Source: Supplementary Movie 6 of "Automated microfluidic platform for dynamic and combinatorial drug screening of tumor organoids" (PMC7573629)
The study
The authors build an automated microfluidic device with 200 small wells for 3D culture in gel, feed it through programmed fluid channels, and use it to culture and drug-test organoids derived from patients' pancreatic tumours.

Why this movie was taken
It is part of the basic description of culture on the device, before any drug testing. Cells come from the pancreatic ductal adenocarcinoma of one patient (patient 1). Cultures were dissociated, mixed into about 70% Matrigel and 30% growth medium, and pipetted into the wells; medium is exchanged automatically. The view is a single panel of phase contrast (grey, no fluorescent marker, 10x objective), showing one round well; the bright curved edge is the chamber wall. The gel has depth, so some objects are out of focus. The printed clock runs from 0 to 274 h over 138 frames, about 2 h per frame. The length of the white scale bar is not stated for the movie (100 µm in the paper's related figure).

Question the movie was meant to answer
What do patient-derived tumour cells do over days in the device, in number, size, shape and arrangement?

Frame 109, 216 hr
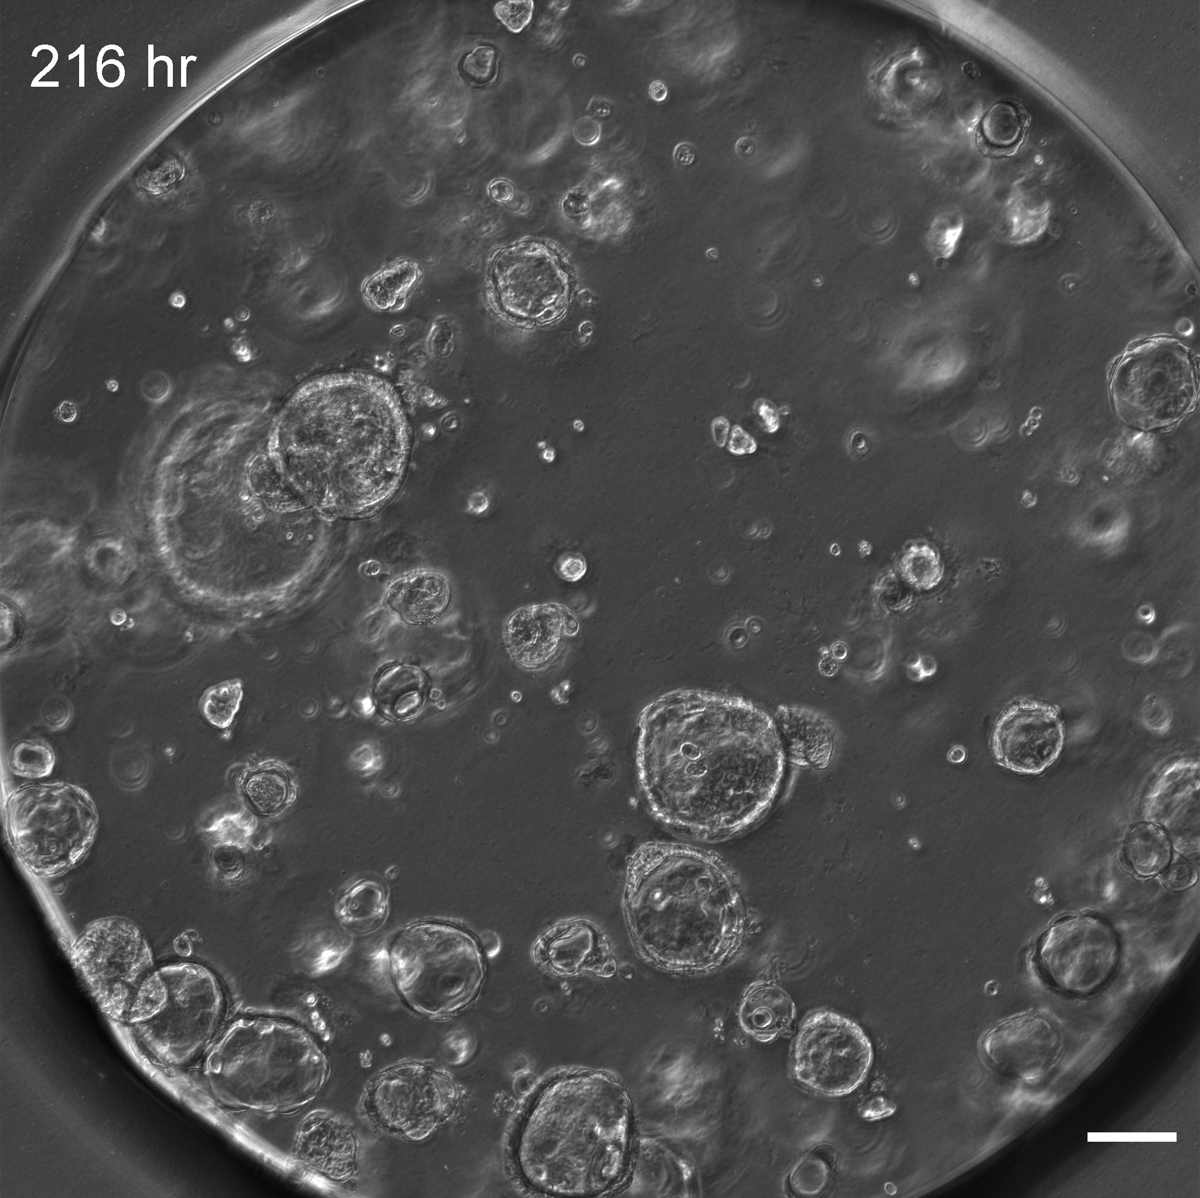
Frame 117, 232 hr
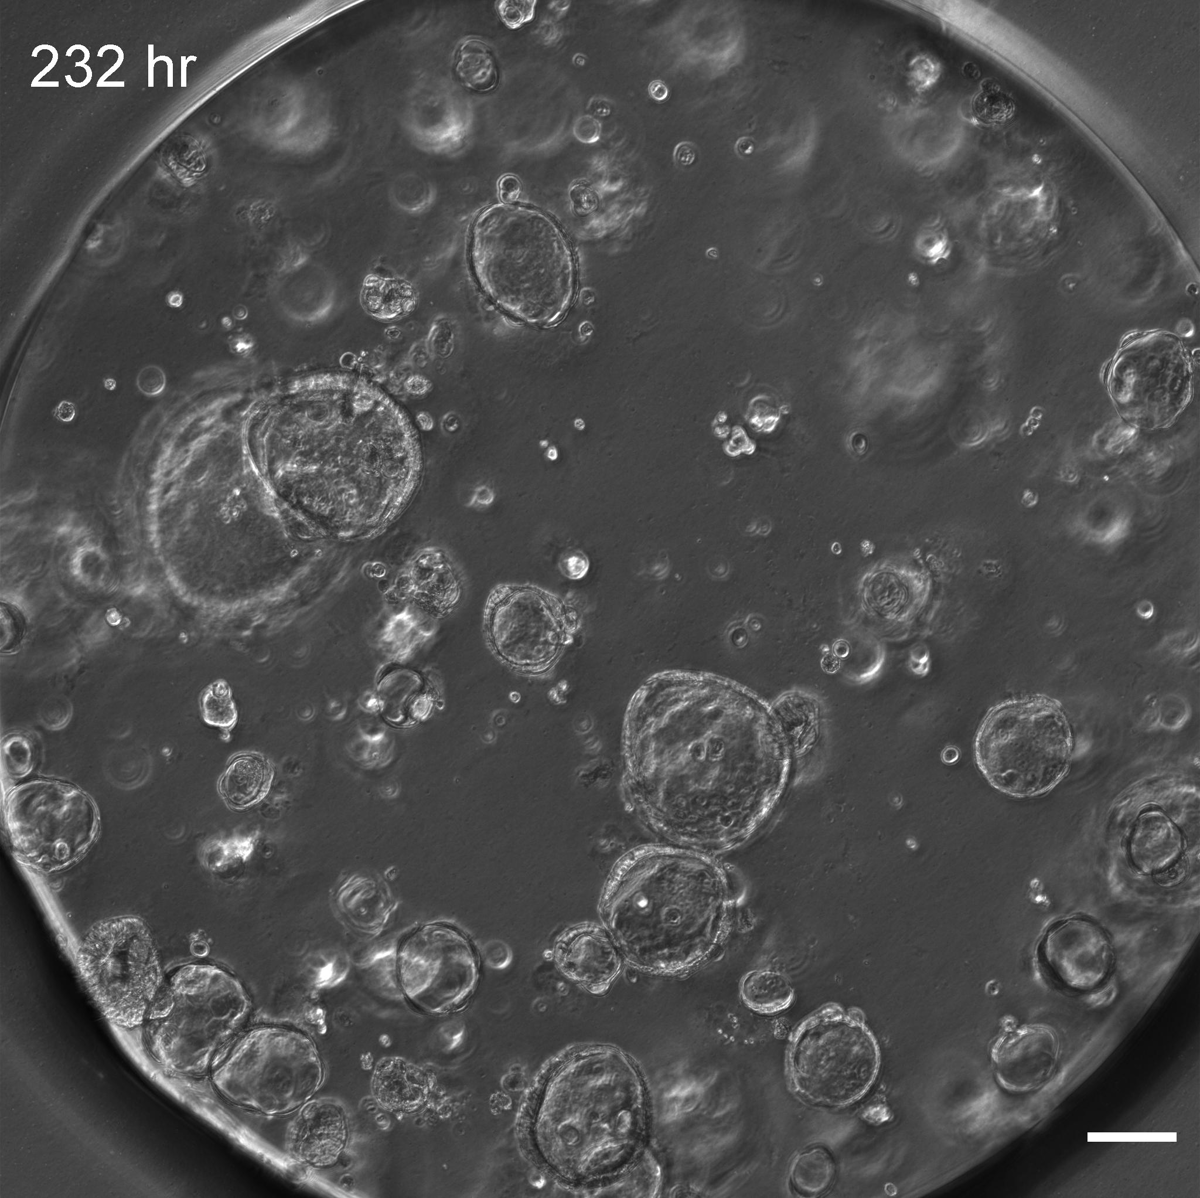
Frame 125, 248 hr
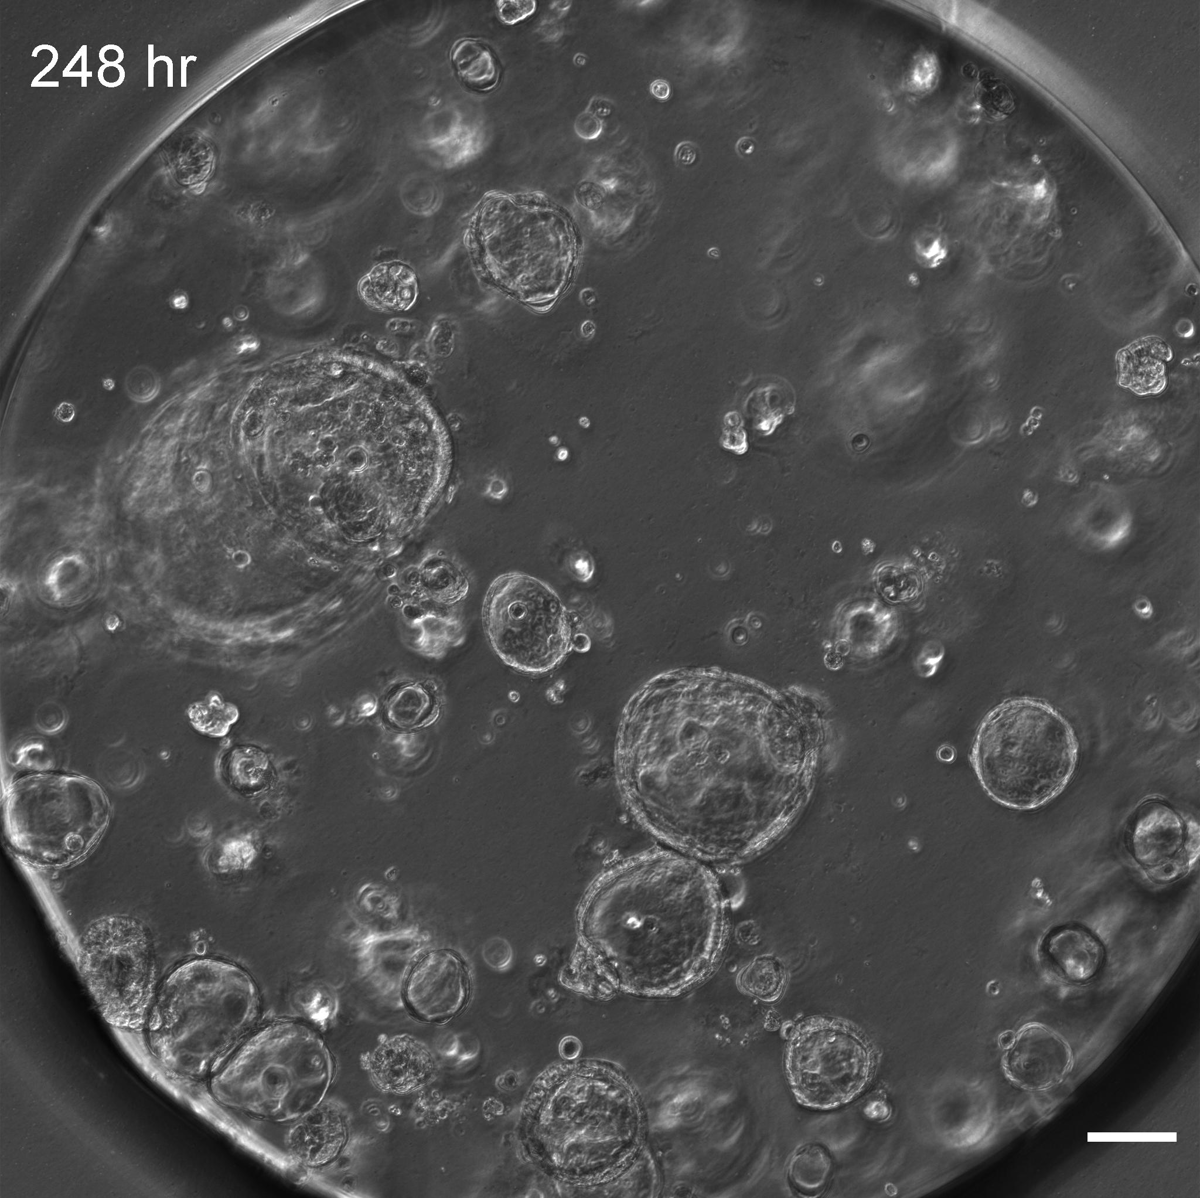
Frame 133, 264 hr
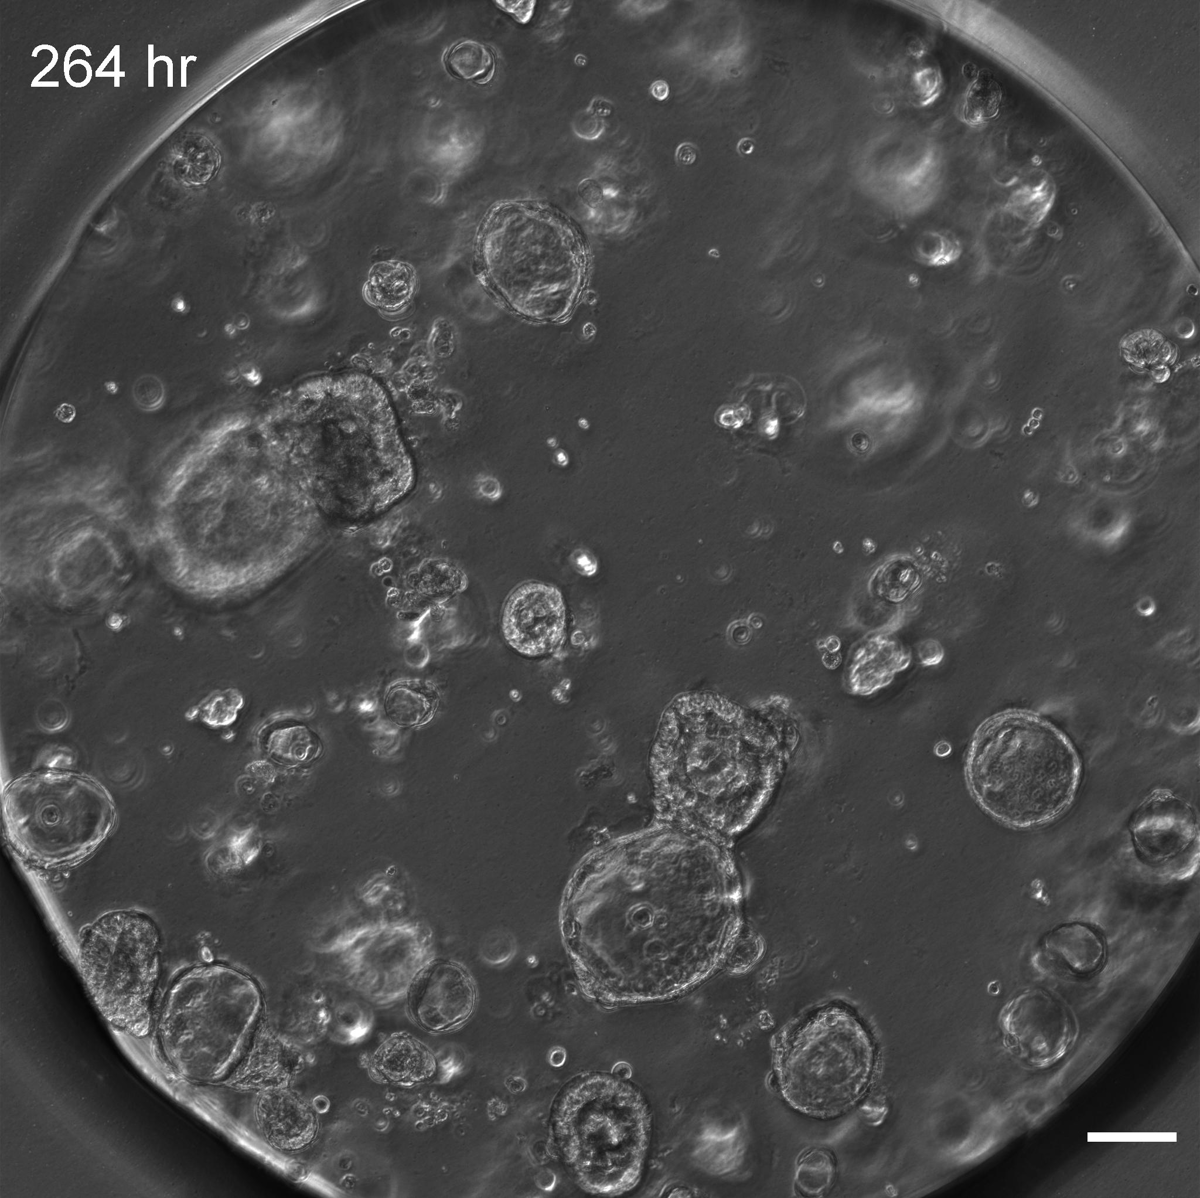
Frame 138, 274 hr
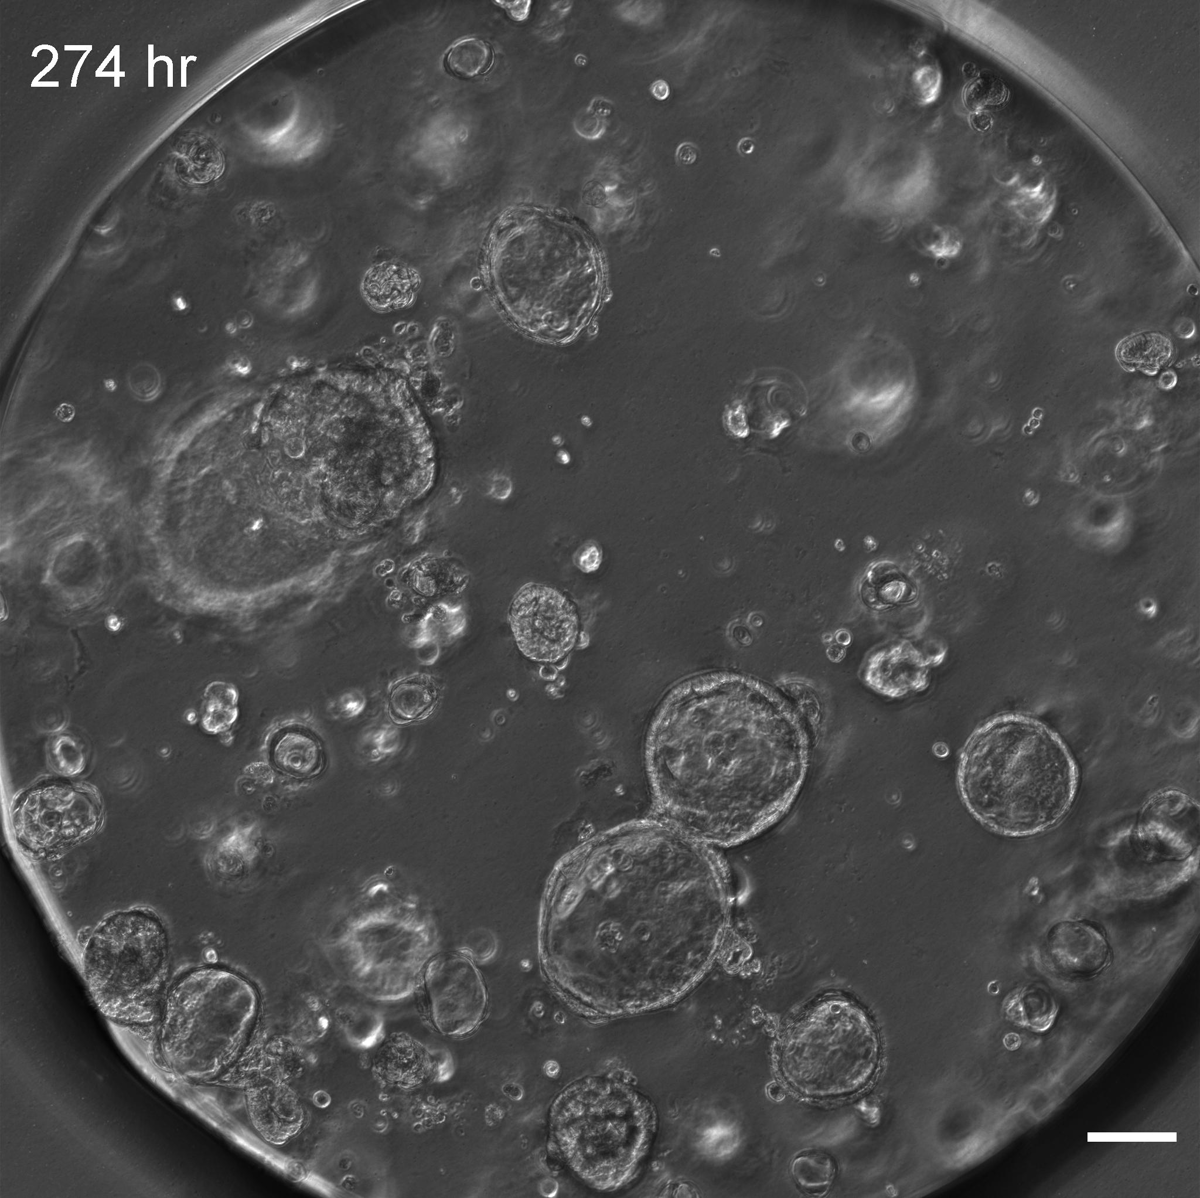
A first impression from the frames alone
Several of the largest cysts collapse within one 2 h interval while equally exposed neighbours stay taut. Frames: the left cysts and the upper central cyst are inflated at 258 h and crumpled at 264 h; the notes place the loss at 262-264 h. The lower central cyst, touching a collapsed one, stays full, and so does the smooth right-hand cyst. Looser groups of losses were noted at about 172-176, 210-216 and 242-244 h. Those gaps are unequal (roughly 38, 31 and 20 h), which does not fit a strictly periodic feed. Inference: a shared pulse (osmotic, mechanical or thermal, perhaps from medium exchange) may trip only walls already near failure, so collapse would report wall strain. Chance clustering of independent ruptures is the main alternative.

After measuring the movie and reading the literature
Tumour cysts in one well often deflate together
In one gel well, hollow pancreatic tumour organoids repeatedly filled and suddenly deflated, and 10 of 18 such deflations in seven followed organoids fell in just four two-hour steps, more than chance shuffling gave; what links them is unknown.

The decisive tests of cause are missing: there is no valve log, no second patient 1 well, and no replicate. What follows rests on one well.

Hollow tumour organoids here do not simply grow: they swell, suddenly lose volume, crumple and refill. The reported event is real. Between 262 and 264 h the two overlapping left cysts, the upper central cyst (area down 56%) and a ring to its upper right deflate. Frame-wide convergent motion is the greatest of the 120-274 h record (z 8.2), and the image as a whole did not shift.

Of seven cysts followed for statistics, two collapsed at 264 h and five did not. The touching lower cyst and smooth right cyst were among the five, but both had collapsed at 176, 212 and 244 h; the smooth one also shrank gently at 258-262 h. Four of the five had emptied 16-20 h earlier. This tempts one to see a protected period, but the record breaks it: the smooth cyst collapsed at 204 and 212 h, the lower one at 230 and 244 h, and one spared cyst had last deflated 50 h before. Size does not decide either: cysts that failed at 264 h were already the largest at 244 h and stayed intact. Wall strain was never measured.

Ten of 18 checked collapses fall in four shared frames, making eight same-frame pairs against about two expected (p about 0.003). Three pairs are the same two cysts, curation was not blind, and wider lists weaken p to 0.01-0.09. Growth between collapses co-varies in contour data, with a possible 46-48 h rhythm; a flow-based check failed to reproduce it. A shared bias is likely, not proven.

Feeding was every 38 h or 36 h in the supplementary model. Collapses at 138 (one cyst), 176 and 212 h would fit; 244 and 264 h do not. Registration jumps 48 h apart, perhaps handling, do not match the group collapses. Debris moved 1-2 px at 212 and 264 h, so coupling through the gel is possible, yet touching cysts did not trigger each other.

Patient 2 has no comparable collapse, patient 3 none by eye, and the colon movie cannot test synchrony. The source text and figure read do not discuss it.

Collapse and refilling is known: PMC7903752 explains it by osmotic rupture and saw no synchrony within a culture. Only partial synchrony, in one human tumour well, is left as new.

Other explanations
1. Independent ruptures clustering by chance, ~25%: for, one well, 18-24 events, non-blind curation, three of eight pairs from one pair of cysts, wider list with jitter p=0.02-0.09; against, p about 0.003 in the seven best-tracked cysts. 
2. Medium exchange directly trips collapse, ~10%: paper states feeding every 38 h, supplement a 36 h cycle. The 138 (one cyst, A), 176, 212 h spacing fits 36-38 h, which the first reader missed; 244 and 264 h do not. Registration/refocus jumps at 44, 92, 140 and 186 h, possibly handling or feeding, do not coincide with the group collapses. No valve log. 
3. Mechanical triggering through gel or contact, ~10%: A and B overlap and may be one event; debris moved 1-2 px at 212 and 264 h, cause or consequence. Against: touching C and D did not follow each other at 244 or 264 h. 
4. Focus or stage artefact, under 2%: no global shift, neighbours stay sharp.

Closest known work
PMC7903752 (opened; BMC Biol 2021), the nearest: mouse pancreas and human cholangiocarcinoma organoids inflate, suddenly collapse to about initial size and expand again; modelled as osmotic pressure rupturing the cell layer. Same: single-cyst collapse and refill. It reports no synchronised oscillation between organoids in one culture, in a passage on mouse pancreas organoids, and fewer oscillations above 400 um. Left as new: same-frame clustering of collapses in one human PDAC well. 
PMC11269295 (opened): lumens in pancreatic cancer organoids; passages read show no collapse of established lumens on contractility drugs, and no synchrony. 
PMC12238380 (opened): lumen fusion and pressure; collapse only of epiblast structures on injection in the passage read. 
PMC12807866 (not opened, abstract opening only): permeability reduces lumen pressure and shapes lumina.

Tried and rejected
Stage/focus artefact. Group collapses locked to the 48 h registration jumps: no match. Background-brightness transients as feed marker: none of the 14 largest at 176, 212, 244 or 264 h. Strict 38 h period: broken by 244 and 264 h. Flow divergence as an independent check of common growth: failed (r=0.04), so the 46-48 h rhythm is provisional. Size threshold: A and C largest at 244 h yet intact. Exemption after collapse: broken by F (204, 212 h) and D (230, 244 h). Contours unusable for B; unreliable for L, O, P and early N/H.

